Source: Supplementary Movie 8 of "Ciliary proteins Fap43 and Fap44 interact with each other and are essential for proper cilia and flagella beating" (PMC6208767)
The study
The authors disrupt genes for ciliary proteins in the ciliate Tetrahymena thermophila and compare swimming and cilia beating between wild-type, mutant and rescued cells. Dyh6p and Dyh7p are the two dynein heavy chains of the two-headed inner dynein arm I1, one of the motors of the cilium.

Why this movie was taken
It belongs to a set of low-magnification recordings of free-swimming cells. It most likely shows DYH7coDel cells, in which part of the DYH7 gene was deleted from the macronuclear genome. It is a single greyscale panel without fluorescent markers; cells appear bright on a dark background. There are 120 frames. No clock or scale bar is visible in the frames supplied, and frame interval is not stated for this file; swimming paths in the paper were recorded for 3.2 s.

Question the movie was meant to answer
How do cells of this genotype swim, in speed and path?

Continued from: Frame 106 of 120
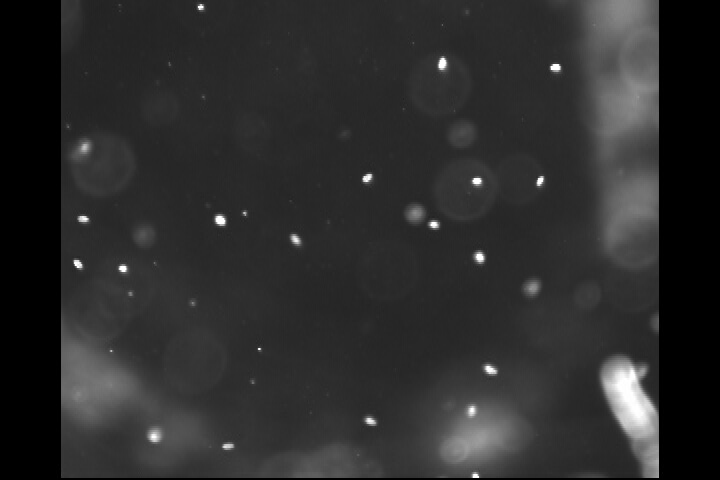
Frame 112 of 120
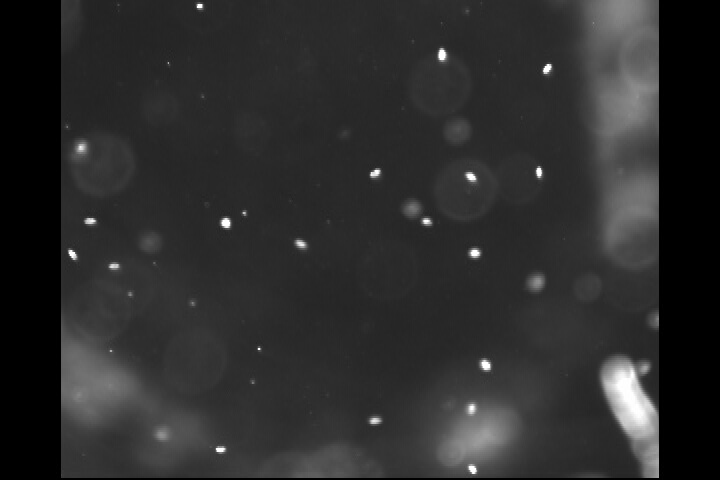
The cells keep rowing forward, and the cell below the parted pair goes on turning the same way. It becomes nearly round in outline and bends its upward track diagonally while gaining about half a body length. Heading and path again move together, so a wider helix seen obliquely, or uneven thrust, fits better than a narrow helix seen from the side.

The parted pair still turns in opposite senses, each by roughly 25-45 degrees, and drifts nearly six body lengths apart, further supporting individual rotational phases. Left of them, a focused cell and a blurred one stay close as both advance, probably swimming at different depths without interacting.

At the lower left, a blurred cell dims abruptly yet keeps advancing, again suggesting that a reflective flank rotates away rather than that its cilia pause. Most focused cells gain half to nearly one body length, without visible reversal.

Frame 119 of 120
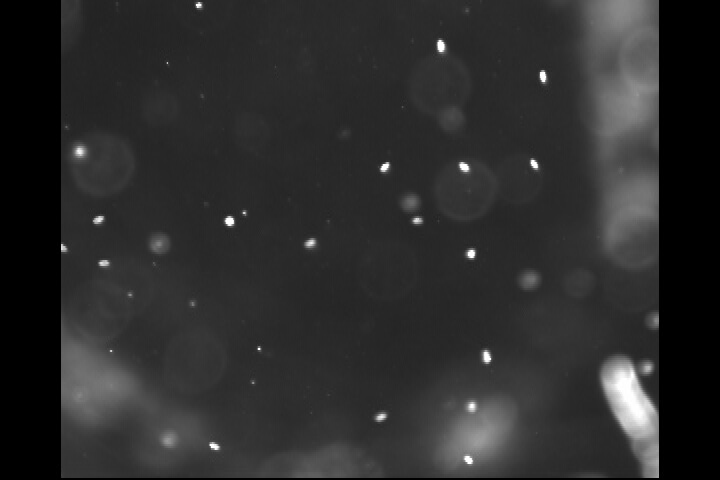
The cells finish the movie still rowing forward, so their cilia sustain thrust. The clearest mover left of centre is the cell that has looped from the start: it bends its path by another 40 degrees and its long axis by about 60, in the same sense as ever, and has now turned through some two and a half circles. A cell on a narrow helix would have bent back many times, so uneven thrust, a surface effect or a steep helix seen obliquely explains it better. Most cells that turn share its sense, including both at the upper right, but one at the lower left and one at the lower right turn oppositely, so individual helical phases remain part of the picture. Two nearly round cells creep, probably pointing partly along the viewing axis.

Most elongated cells gain about 0.6 to one body length in seven frame steps. Assuming 50 µm cells and a 3.2 s movie, that is roughly 160-270 µm per second. Wild-type *Tetrahymena* averaged about 407 µm per second in one study [PMC9776847], so slowing by weakened bending without I1 is possible. Only matched wild-type and rescued cells could show that, and reversal remains untested.

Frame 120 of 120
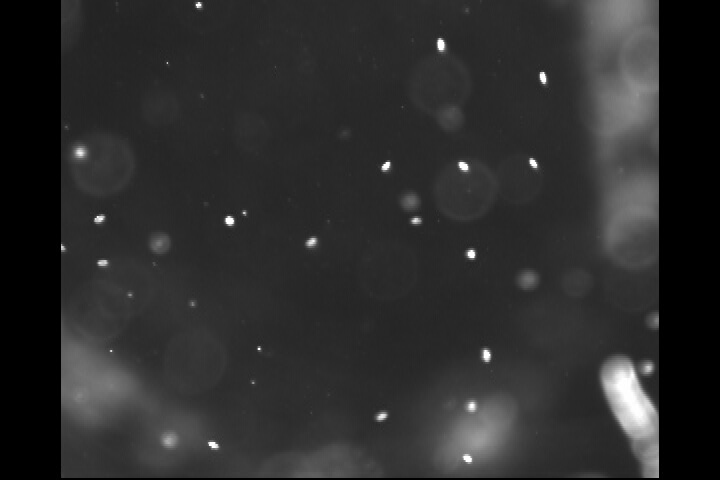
The cells are still rowing forward when the recording ends. In this single frame step most elongated cells advance roughly a tenth of a body length along their own axes, in different directions, while nearby specks stay put. That matches the pace of the previous interval, so ciliary thrust is continuous at this time scale. Changes in lean are too small here to say anything new about helical swimming. The nearly round cell right of the centre hardly moves, again probably because it points partly along the viewing axis.

Across the movie, these cells swim persistently, but in two styles: some travel far along wavy tracks, while others circle in one sense and gain little ground. No sustained backward swimming is visible, although a few hairpin turns by cells that briefly look round are ambiguous. If they are DYH7coDel cells, the other dyneins probably suffice for coordinated propulsion without a working two-headed I1 arm. Whether that loss slows them or favours looping needs matched wild-type and rescued cells and a known frame rate; whether it blocks reversal needs a deliberate stimulus, such as depolarisation with raised potassium.

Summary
Each *Tetrahymena* cell rows with rows of cilia, whose dyneins slide microtubule doublets to make bends. Most cells keep swimming from frames 1 to 120, usually gaining about 0.1-0.15 body length per frame, without sustained backing up. Specks drift at most about two body lengths over the whole movie, so the medium cannot carry the swimmers. The compact spot at the upper left drifts with them and is probably not swimming.

Two swimming styles appear. Several cells, including the lower central neighbour, travel far on wavy tracks whose bends alternate, in the clearest cases about every 20-28 frames, as body rotation along a helix predicts. That neighbour ends about fourteen body lengths from its start. The upper one circles in one sense throughout, once per roughly 46 frames, and ends about one body length from its start. A cell near the right-hand haze also completes more than one and a half circles in that sense. Two cells overlap at frames 63-70 and separate from frame 73 onward without backing up. Some round, slow cells later elongate, so foreshortening explains part of the speed spread.

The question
The movie answers this partly. It shows path well: cells swim persistently, on wavy tracks or loops (frames 1, 33, 63, 94 and 120 for the central pair). Speed is only relative, at about 0.6-1 body length in seven frames for elongated cells (frames 112-119). If cells are 50 µm long and the movie lasts 3.2 s, that is roughly 160-270 µm per second, against about 407 µm per second for wild type in one study [PMC9776847]. In two other recordings from this paper, whose genotypes are not stated here, cells of similar image size cover about 2.3-2.7 times as much path per frame and swim straighter; a third looks much like this one. If magnification and frame interval match, these cells are slow and curve more than those in the two faster recordings. If these are DYH7coDel cells, the remaining motors sustain coordinated swimming without Dyh7p. Whether they fail to reverse cannot be judged without a stimulus.

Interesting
First, the upper central cell loops while its neighbour progresses. Uneven thrust around the body, surface-guided circling or a steep helix could explain this. I am sure of the looping, because path and body turn together about two and a half times, but unsure of the cause. Three-dimensional tracking at several distances from the glass, in mutant and rescued cells, would separate these.

Second, two cells pass closely (frames 63-88) without reversing, yet a cell at the left makes a hairpin turn around frames 10-20 with no neighbour touching it. The pair may have crossed at different depths. The hairpin is probably a swing through the viewing axis, since the cell looks round as it turns, but a brief reversal is possible. Controlled front-end bumps and raised potassium, with calcium imaging, would distinguish absent calcium entry from a ciliary failure to respond.

Third, blurred cells flash for a few frames without a clear size change (near frames 12, 23, 45, 56 and 101). What is probably one cell flashes near 12, 56 and 101, about 45 frames apart, close to the looping time of the central cell. A reflective flank, perhaps the oral side, may pass the light once per turn. This is tentative. High-speed imaging of labelled oral structures would test it.

